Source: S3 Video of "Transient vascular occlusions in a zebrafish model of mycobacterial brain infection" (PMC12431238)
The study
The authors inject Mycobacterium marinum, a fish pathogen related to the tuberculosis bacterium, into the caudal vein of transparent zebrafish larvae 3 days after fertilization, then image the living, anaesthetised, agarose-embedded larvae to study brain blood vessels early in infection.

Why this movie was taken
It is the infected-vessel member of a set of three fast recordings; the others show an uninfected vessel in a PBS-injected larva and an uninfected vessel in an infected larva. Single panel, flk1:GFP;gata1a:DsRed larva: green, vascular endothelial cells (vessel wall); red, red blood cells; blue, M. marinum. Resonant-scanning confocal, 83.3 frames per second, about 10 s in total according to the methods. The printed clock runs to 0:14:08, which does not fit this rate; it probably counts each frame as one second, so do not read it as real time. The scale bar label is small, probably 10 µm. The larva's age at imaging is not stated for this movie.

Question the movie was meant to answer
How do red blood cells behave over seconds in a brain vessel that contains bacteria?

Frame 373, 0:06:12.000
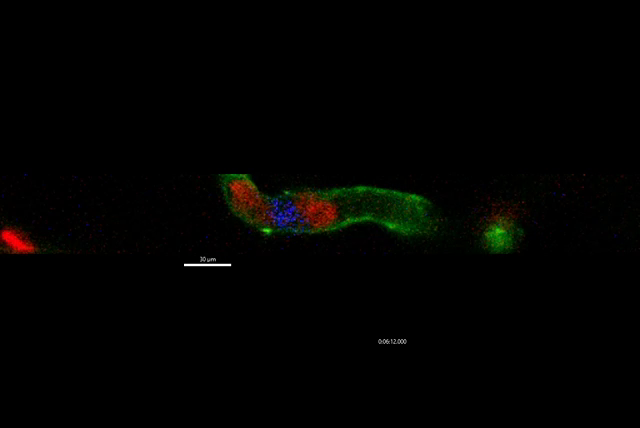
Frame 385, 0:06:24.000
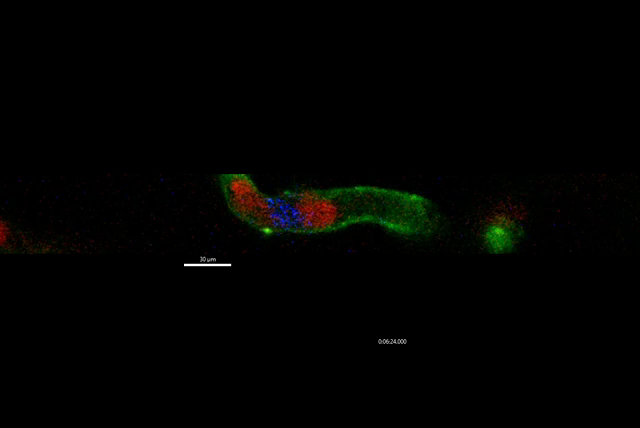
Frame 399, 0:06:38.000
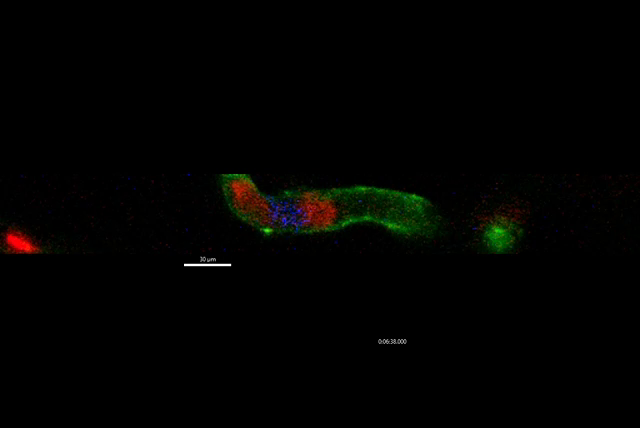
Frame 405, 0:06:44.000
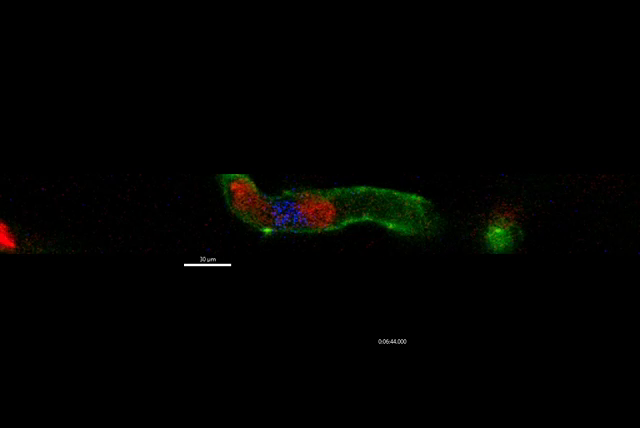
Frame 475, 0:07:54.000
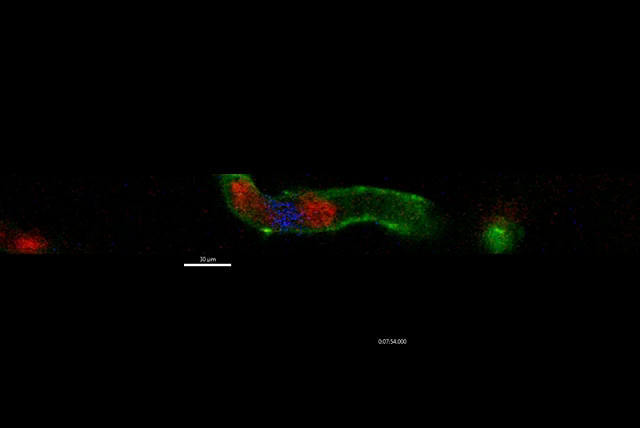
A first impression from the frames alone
The bacteria and red cell plug moves by stick-slip, always toward the bend. Seen: the column rests, slips about 0.2 µm toward the bend (about frames 340-388), rests for over 1 s, then slips again from about frame 500 with a decaying tail, about 0.65 µm in all if the bar is 10 µm. The flk1:GFP wall stays fixed, so larval drift is unlikely. Inference: rest followed by a decaying slip suggests a friction or weak-adhesion threshold that is sometimes exceeded, or viscoelastic relaxation. It does not fit a colony rigidly fixed to endothelium. A plug close to yielding might clear or re-lodge on its own.

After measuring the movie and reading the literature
Blocked brain vessel's "stuck" plug shifts twice
In one fish brain vessel blocked by mycobacteria, two red cells and the bacterial clump between them, described as stagnant, shifted by less than about a micrometre in two steps several seconds into a ten-second film, while the far vessel wall stayed still.

Nothing here tests a cause. Pressure was not measured, no other movie shows a blocked vessel at this speed, and the evidence is one vessel and two events.

The authors filmed this vessel to ask whether red cells move when mycobacteria occupy the lumen, and called them stagnant. Against ordinary flow that is right: in the two uninfected vessels cells stream across the field. On a finer scale the plug does shift. Both red cells moved toward the bend in two of two episodes, starting near frames 342 and 490, with a pause of about a second between. The right cell's trailing edge moved about 0.33 and 0.58 µm. The clump moved in both, though its first shift is small (0.61±0.18 px) and its track alone does not need two steps. The far wall did not move across either slip (0.00±0.02 px), and artificial shifts are recovered accurately.

Two parts of the first reading fail or stay open. Movement is not always toward the bend: both red cells first crept slightly away, by 0.3-0.6 px after wall correction. The clump did not. And stick-slip is not established. A smooth curve describes the right cell better than two sudden slips, though not the left. Equally, I cannot dismiss a threshold: the clump rests for four seconds and then moves.

I slightly favour passive displacement by changing pressure, with slow relaxation. The left cell travels 1.7-1.8 times as far as the right and sits in a narrower arm, where measured widths predict about 1.6. The right cell also pulses near 2.5 Hz, as the wall does weakly, perhaps the heartbeat, but that rhythm is clear only for part of the film. Against this, the clump moves only 0.5-0.7 times as far as the right cell in a lumen of similar width. It therefore lags, possibly because it is partly held. No row of it looks pinned, so over seconds it is not rigidly fixed. Wall movement near the bend accompanies the second slip and could be cause or consequence.

The paper reports stagnation over ten seconds and detachment within minutes to hours, with no step or reversal in Figs 2 or 3; S1 Fig is a workflow. The nearest outside study saw no movement of established fungal masses in zebrafish vessels; another describes moment-to-moment pressure changes across fine vessels. What is left as new is small: sub-micrometre shifts inside a period scored as stagnant, in one vessel, with no shown link to later detachment.

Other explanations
1. True stick-slip over an adhesion or friction threshold (about 35%). For: clump rests for 4 s, then moves; abrupt onset and decaying tail in both red cells; clump lags the cells. Against: red cells creep backward early on; only two events; a smooth curve fits the right cell better; threshold not testable without pressure.
2. Local wall or tissue movement near the bend (about 12%). For: the bright wall spot there moves about 0.35 px with slip 2, hardly with slip 1; left-arm outer wall measure shifts about 1 px, though contaminated by green signal rising where red arrives. Against: far wall still; displacement of the cells much larger than of the spot. It could be a consequence of plug motion.
3. Focus drift, tilt or bleaching (about 5%). Left cell changes shape near the cropped edge of the frame, so part of its shift may be out-of-plane movement. Against: green intensity flat within about 1%, right wall fixed; blue fades about 15%, mostly before the slips.
4. Active movement by an unlabelled phagocyte or by endothelium (about 3%). No label to test it.

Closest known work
Nearest: PMC12431238 (source, opened): same vessel; stagnation over 10 s and detachment over minutes to hours. Left as new: two sub-micrometre shifts inside the 'stagnant' period, in one vessel.
PMC9022829 (opened at passages; Cryptococcus in zebrafish): masses block vessels with blood cells trapped behind; no evidence of movement of established masses along vessels. Same geometry, different pathogen and time scale.
PMC12244714 (opened at passages; Group B Streptococcus in zebrafish brain): persistent and transient microcolonies; no fast tracking in the passages read.
PMC5747476 (opened at passages; zebrafish trunk): red cells nearly block fine vessels, and pressure across each vessel varies from moment to moment; a plausible driver, no pathogen plug.
PMC8962364 and PMC8754422 (capillary stalls): abstracts only. Searches found no report of stepwise plug motion, but the last search was refused.

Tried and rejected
Whole-field drift (right-hand wall 0.00±0.02 px across each slip). Estimator bias (synthetic shifts). Duplicate frames (none among those decoded). Slips triggered by cells in the neighbouring vessel (not supported). Clump pinned along one side (not seen by row). Left-arm wall as a clean measure (contaminated). 30 µm scale bar (would give a vessel over 20 µm wide against about 8 µm in the paper). My own earlier claim that the whole column crept backward: narrowed to the red cells, since the clump did not. My earlier use of backward creep in the pause against stick-slip: withdrawn as borderline in one object and absent in two.

